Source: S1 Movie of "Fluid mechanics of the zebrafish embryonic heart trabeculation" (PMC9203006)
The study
The authors image beating hearts of zebrafish embryos 3 days post fertilization, reconstruct the inner (endocardial) surface of the ventricle, including its trabeculae (uneven wall structures), and use its motion in computer simulations of blood flow.

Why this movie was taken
It is a check of the image processing. Grey is the microscope image: one plane of a spinning-disk confocal 3D stack, line Tg(fli1a:Gal4ff;UAS:EGFP-CAAX), with EGFP on endocardial cell membranes. Red is the 3D reconstruction, segmented at one time point only and moved to the others by a motion-tracking algorithm. Green marks parts of the reconstruction close to the displayed plane. Left: a single intra-trabecular space; its straight edge is probably where it was cropped from the ventricle. Right: the whole ventricle. The number above each panel appears to be a time-point counter (imaging at 100 frames per second, about 25 per cardiac cycle); playback may repeat the cycle. Axis units are not printed.

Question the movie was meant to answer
How do the two reconstructions move over the heartbeat, and how does their outline compare with the membrane signal in the image?

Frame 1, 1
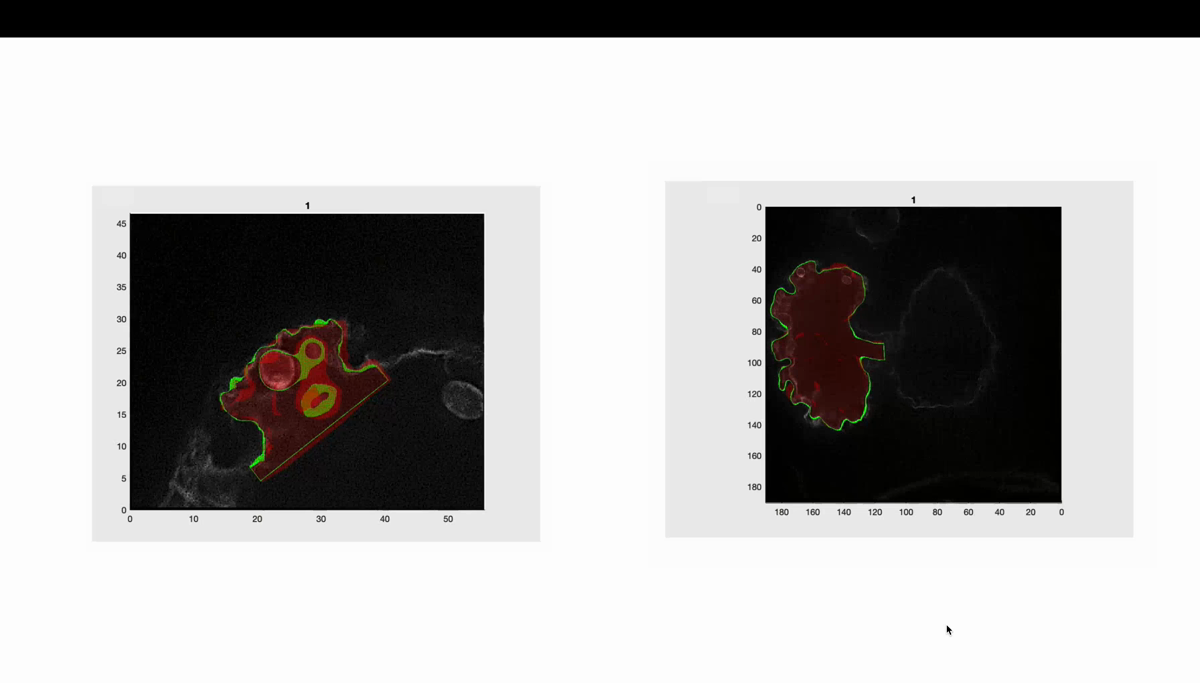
The endocardium, the thin endothelial sheet lining the heart, moves with each beat of this 3-day embryo because it is coupled to contracting cardiomyocytes. The muscle is unlabelled; EGFP-CAAX shows only endothelial membranes, so muscle shortening must be read from how the lining moves. As trabeculation begins, muscle ridges protrude inward and the endocardium drapes over them, leaving blood-filled recesses between. In systole the wall should squeeze blood from these recesses into the main lumen; in diastole they should refill. The movie tests whether a surface segmented once and then tracked follows the real lining, since the simulated flow is driven by that motion.

At time point 1 the ventricle's outer side is scalloped into lobes that fit recesses between ridges. A short, straight-ended neck points toward a large, faintly labelled chamber, the atrium, so the neck is likely the cropped atrioventricular canal. The single space shows the same membranes as the outer lobe at one end of the ventricle, so both views sample one plane. Rounded profiles interrupt its cavity. The two without bright filling are probably trabecular struts sleeved by endocardium; the bright oval could be a strut or a rounded EGFP-positive cell. The in-plane contour follows much of the membrane signal. One frame cannot fix the cardiac phase, but a large, well-filled atrium suggests that the ventricle is not at its fullest.

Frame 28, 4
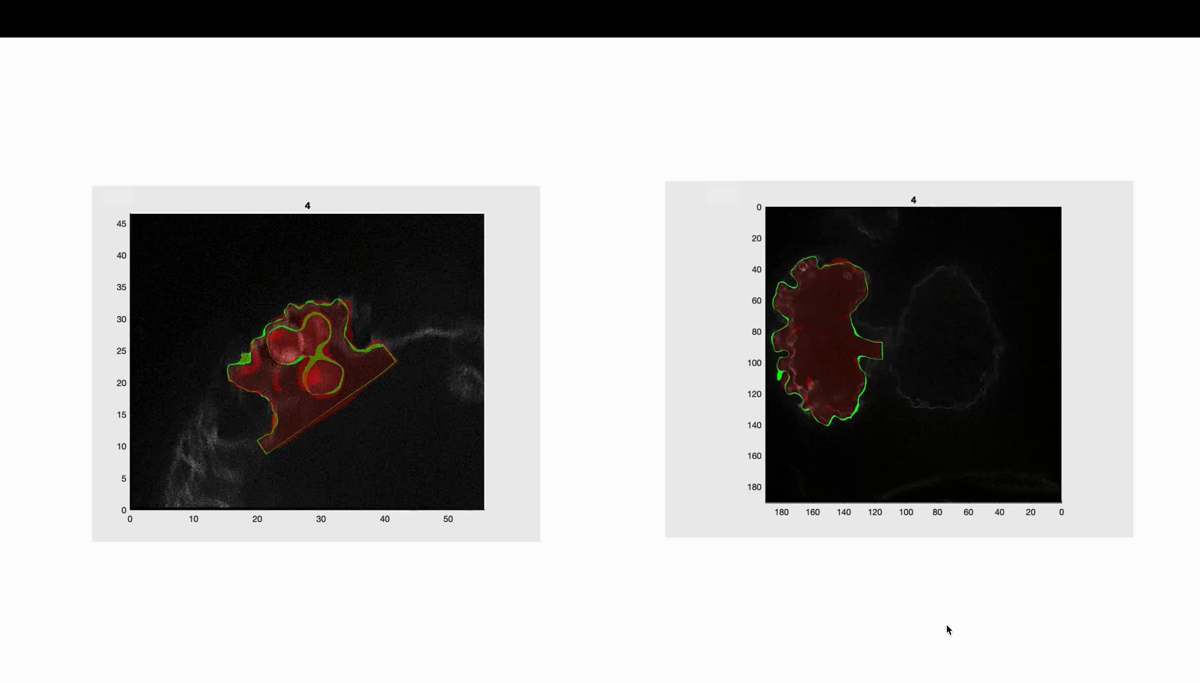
The ventricle is probably already in systole and is being carried along its long axis, while the atrium takes in blood. The ventricular lining shifts toward the end that holds the single space, with no change in length and only slight narrowing. The atrial outline grows by about a tenth in area, as expected for a relaxed chamber filling while the ventricle contracts. With so little loss of ventricular outline, ejection may be slow here or may be going on outside this plane.

The single space moves with its end of the ventricle, with most of the displacement coming late, and keeps nearly the same size while its cropped edge turns by about four degrees. Its strut profiles change more than its outline: broad bands thin into rings with wider openings, and the lower profile opens most. A strut need not have swollen; the trabecular network probably also moves through the imaging plane, so each sleeve is cut at a new level. The neighbouring oval blurs at time point 4, which fits that reading. The oval is probably a rounded EGFP-positive cell, about 6 µm across, in the ventricular lumen. The tracked contour still broadly follows the lining.

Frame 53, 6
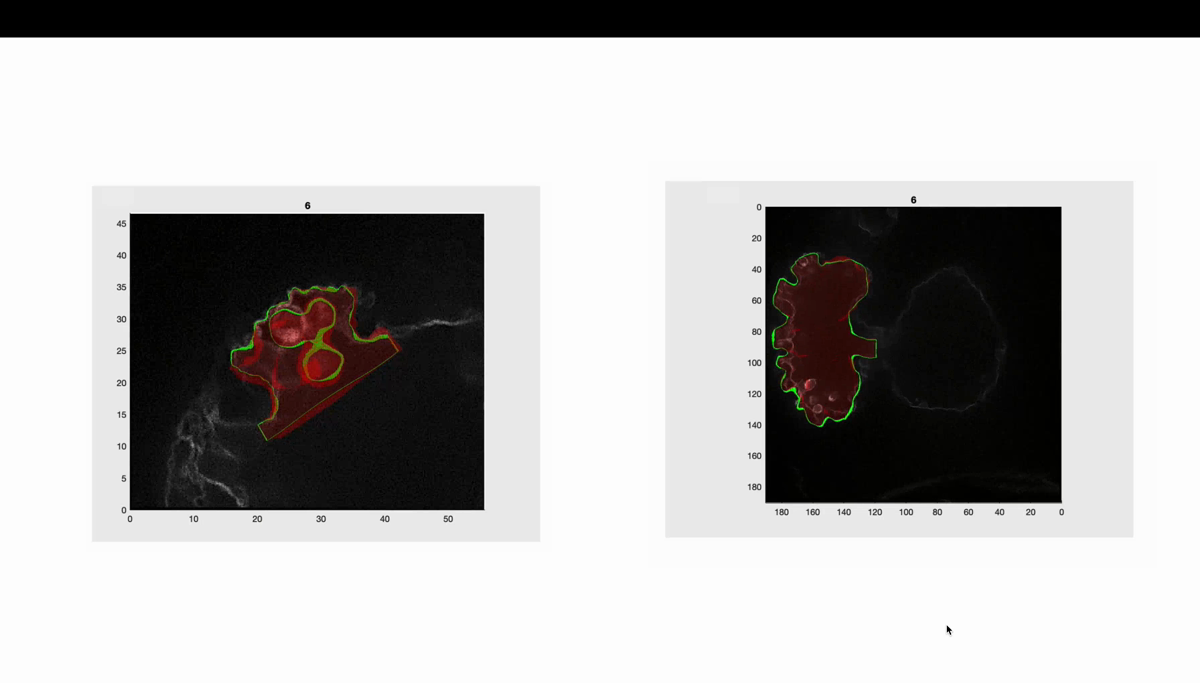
The ventricle is in systole, with the atrium filling as the junction between them is pulled toward the ventricle. The tip of the cropped neck retreats from the atrium, the ventricular lining narrows slightly without shortening, and the atrial outline broadens again. Ventricular muscle drawing the atrioventricular junction inward would explain all three and help draw blood into the atrium, although whole-heart displacement could contribute.

The single space is carried outward almost as a unit, with little change in depth or length, so it shows little sign of being squeezed. Its recess and struts are also moving through the imaging plane: the oval cell nearby fades, an adjacent membrane network sharpens, and the band joining the strut sleeves thickens as the lower opening narrows slightly. Small bright rings also enter the plane inside the opposite end of the ventricle. They are probably not trabeculae but rounded blood-forming cells: a two-colour movie of this same heart shows round cells there carrying both the endothelial label and the red-cell reporter gata1:DsRed, and other work finds such cells attached to the endocardium from about 74 hours (PMC11366026). The outer contour still broadly follows the lining.

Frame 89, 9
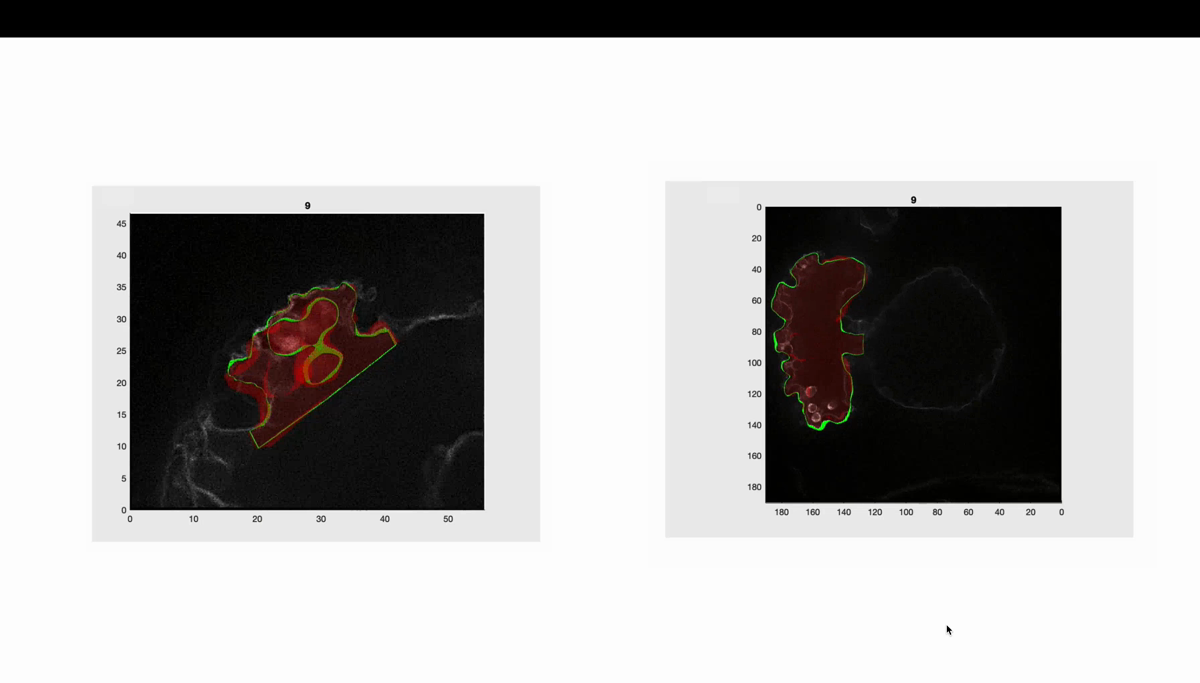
The ventricle is in advanced systole, and the wall on the atrial side does most of the moving. That wall draws inward and the neck retreats further, so the waist narrows by about a tenth; the outer wall barely shifts and the long axis even lengthens by about 2%. The atrium widens mainly toward the ventricle and gains about another tenth in area, which supports the idea that the descending junction stretches it open as it fills. The round cells at one ventricular end become clearer and more numerous as they enter the plane or are crowded together.

The single space stretches along the wall while becoming shallower: its cropped edge lengthens by about 8% and its depth falls by about 6%, so it changes shape more than it empties. Its struts remain separate and only the lower opening narrows. The in-plane and projected cropped edges now nearly coincide, so the tracked surface is also changing its tilt in depth. Across the lumen a curved membrane comes into view; it is the atrial-side ventricular wall drawing closer. There the EGFP-CAAX membrane now lies several micrometres inside the tracked contour, so the tracked surface seems to follow only part of this wall's inward movement.

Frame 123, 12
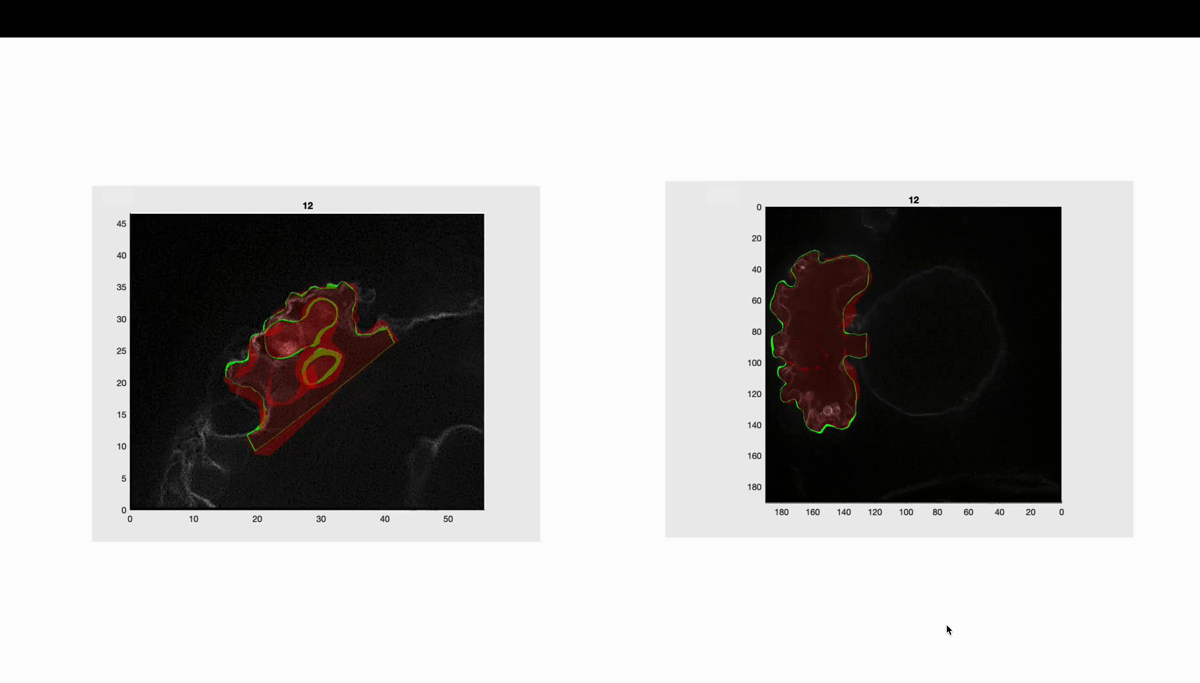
The ventricle appears to have reached its tightest point in this plane around time points 9 to 10, near end-systole, and is now beginning to relax. The lobes on its atrial side bulge outward again, the far end extends slightly and the neck edges back toward the atrium, while the outer wall stays nearly still. The atrium remains full, so its contraction is probably not driving this widening; muscle relaxation and elastic recoil are likelier, though heart rotation could contribute. The round cells at one end merge into a haze around one remaining pair as they leave the plane.

The tracked surface recovers earlier than the lining it should follow. Along both atrial-side lobes the EGFP-CAAX membrane lies roughly 6 to 7 µm inside the contour, the widest mismatch so far, so the reconstruction probably understates how far this wall moved in. In the single space, whose picture has not yet advanced beyond time point 11, the band joining the two strut sleeves disappears between 10 and 11, leaving separate profiles, while the projected cropped edge separates from the in-plane edge. A shifting section is likelier than a strut breaking. The facing atrial-side wall is still slightly closer, so local refilling is not yet evident here.

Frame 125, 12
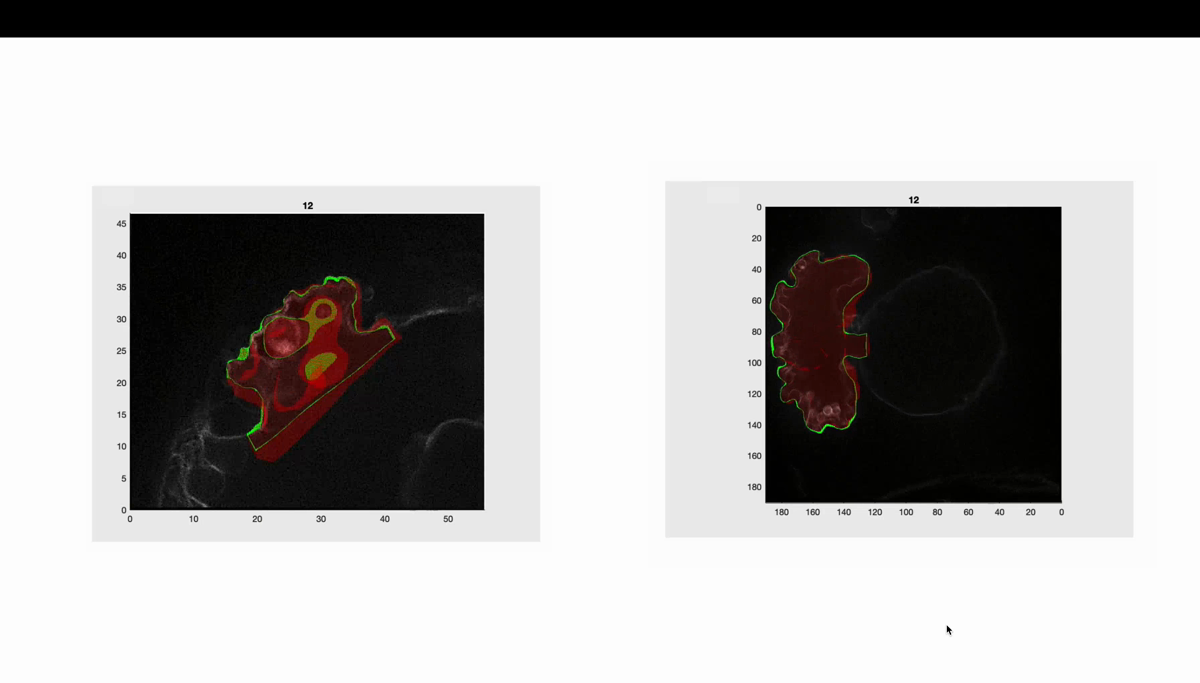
The small recess is probably starting to deepen as the relaxing wall carries its lining outward. Its outer lobes move slightly away from the cropped edge, which stays nearly in place. This is the first hint of local refilling, though tilt could mimic it: the projected cropped edge spreads further from the in-plane edge, and the facing membrane draws slightly closer. The whole ventricle is unchanged and the counter still reads 12, so the panels may be briefly out of step and the timing of the two cannot be compared.

The tracked strut surfaces change most. The upper profile closes from a wide loop to a small ring on a broad band, and the lower opening becomes a solid patch. The brightest endocardial membrane nearby barely shifts, so the struts have probably not contracted; the plane more likely now grazes their sleeves almost tangentially. The return of a band also argues against any strut having broken. The outer contour still follows the membrane broadly, but lies slightly outside it in places.

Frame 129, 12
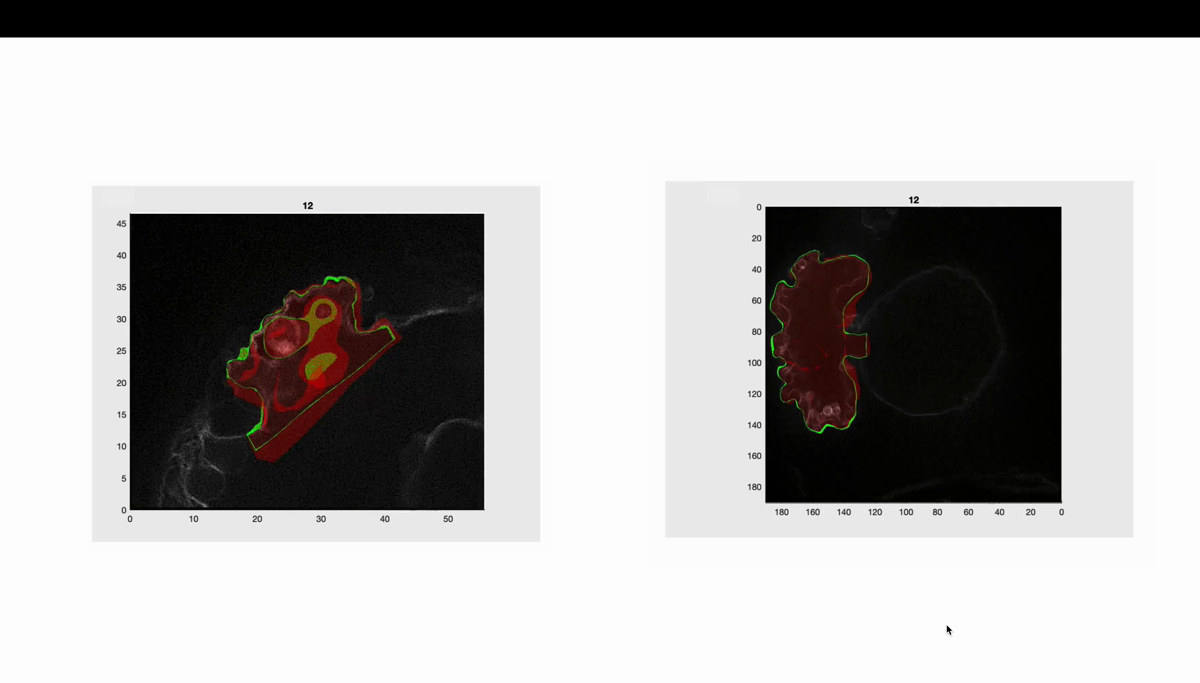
The endocardium does not visibly move in either reconstruction: the recess lining, the strut sleeves, the ventricular lobes, the neck and the atrium all keep their shape and place, and both counters still read 12. This is the same recorded moment held on display, not a pause in the heartbeat, so it adds no evidence for or against ventricular relaxation or local refilling.

With both panels now holding at time point 12, the recess's last small outward shift was its panel catching up with the whole-ventricle panel. Their timing can therefore be compared: the membranes around the recess coincide with those at its end of the whole ventricle, so the two views show one recorded moment at two magnifications. The slight deepening of the recess belongs to the same phase as the early widening of the ventricle.

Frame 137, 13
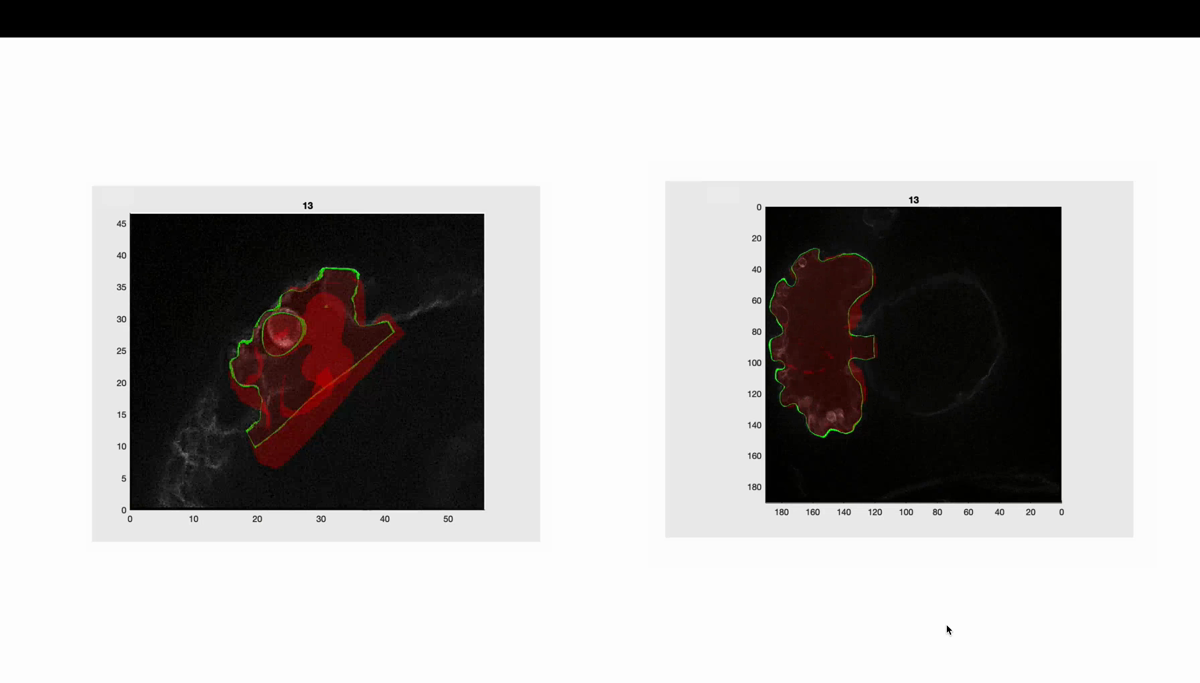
The ventricle is now clearly relaxing and filling from the atrium, because the two chambers change in opposite directions. The ventricular lining lengthens by about 3% at both ends together, its atrial-side lobes bulge and the neck advances, so its outline gains about an eighth in area. The atrial outline shrinks for the first time, by about a tenth, mostly on its upper side. Shrinkage away from the junction is hard to explain by the neck pushing on the atrium. Blood is unlabelled here, but in the two-colour movie of the same heart gata1-labelled blood cells streak through the canal at this stage, as the ventricle's blood signal rises and the atrium's falls. Whether the atrium empties passively or has begun to contract is still open.

The small recess deepens mainly at one outer lobe, so any refilling is uneven. The in-plane profiles of two struts vanish, leaving one oval profile; this supports the tangential-cut reading, with the plane now passing beyond those struts. The facing atrial-side membrane blurs and fades, as expected if it moves quickly outward or leaves the plane. The tracked contour sits slightly off the bright membrane around the oval.

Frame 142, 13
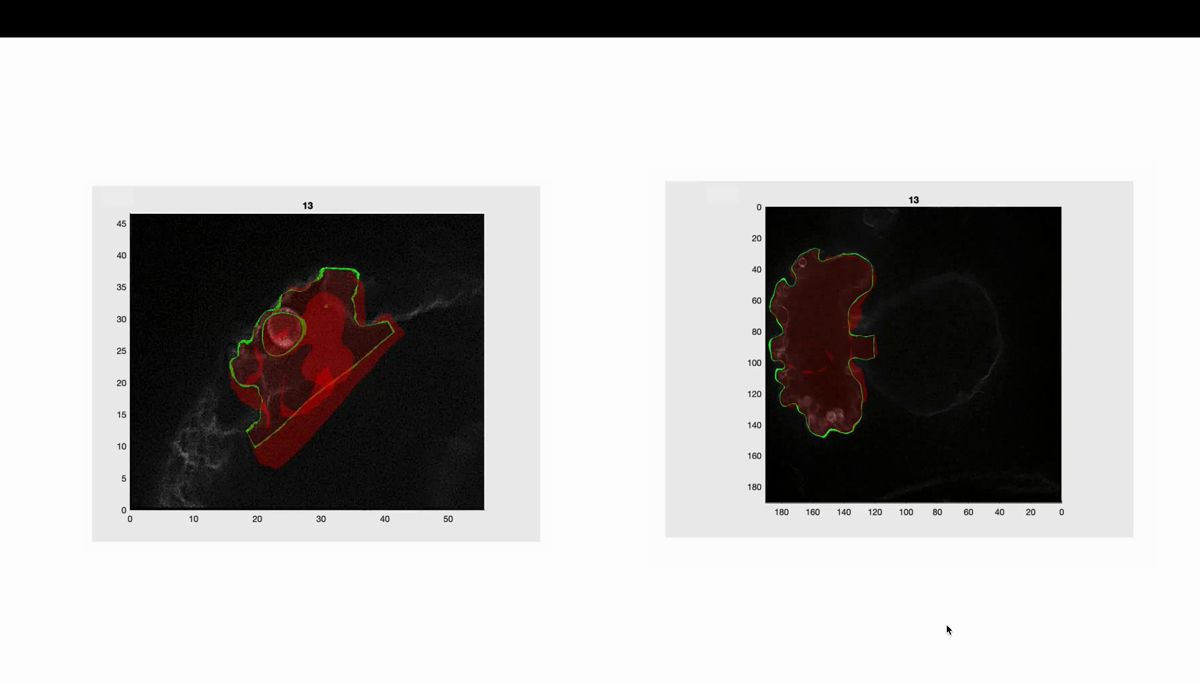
The ventricle, its recess and the suspected atrium show no measurable movement. Both counters stay at 13, so this is the same recorded moment held on display, not a pause in relaxation or filling. The scalloped endocardial outline, the neck, the atrial wall and the oval strut sleeve in the recess all keep their shape and position. The opposite changes in the two chambers, which pointed to ventricular filling, are therefore neither strengthened nor weakened.

The one difference is inside the ventricle, where a short piece of the tracked surface becomes visible in mid-lumen, while the nearby membrane signal and the ventricular outline stay put. It is probably part of the reconstruction at another depth becoming clearer as the display updates. With no matching EGFP-CAAX membrane appearing there, it should not be read as a trabecula forming or a strut moving into the plane.

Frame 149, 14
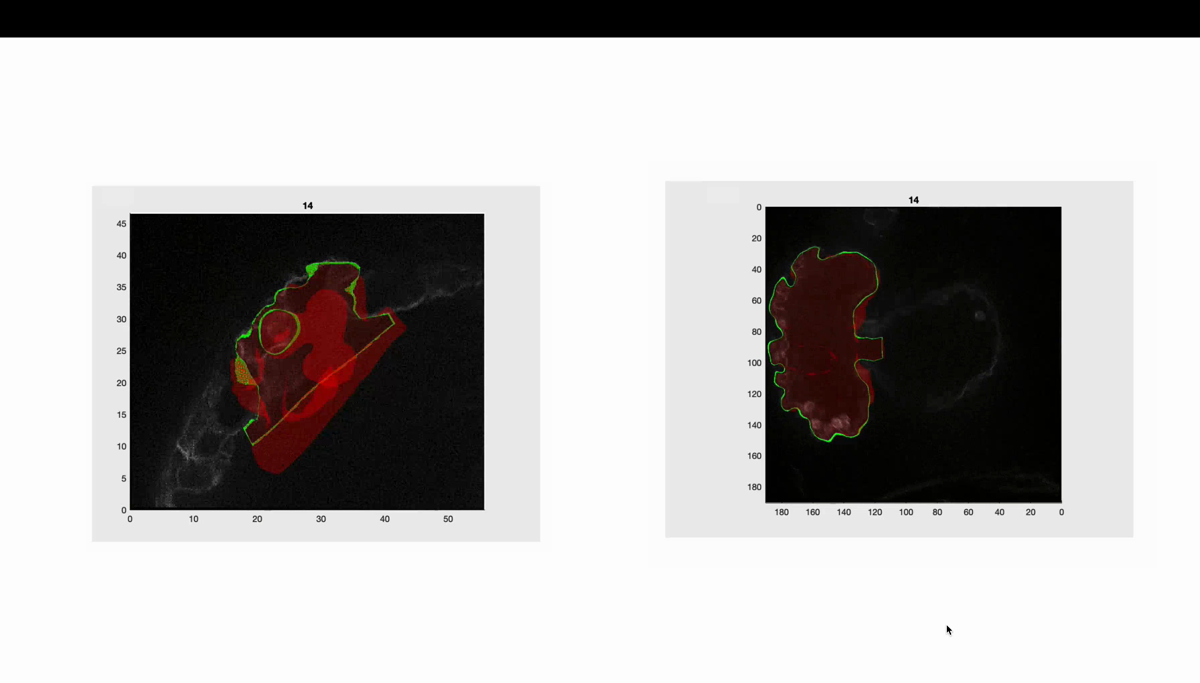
The ventricle keeps filling while the atrium empties. The ventricular lining now widens as well as lengthens: the lobes on its atrial side bulge, the neck advances again and the outer wall edges outward. The atrium loses roughly a fifth of its in-plane area and about a seventh of its height in one time point, about 10 ms, from its upper and lower walls, while its far wall barely moves. Such rapid shrinkage favours atrial contraction over passive emptying, though the atrium could also be leaving the plane. Several round cells return to the plane at one ventricular end, and a similar profile appears just inside the atrium's far wall.

The small recess is carried outward with its cropped edge, which lengthens by about 3%, so it widens slightly along the wall with little net deepening. One outer lobe recedes from the in-plane contour, leaving a meshed patch where the plane probably grazes the tracked surface, which weakens the earlier idea that this lobe was refilling. The endocardial membrane inside the oval profile fades, though the tracked oval persists, so their match is harder to judge there.

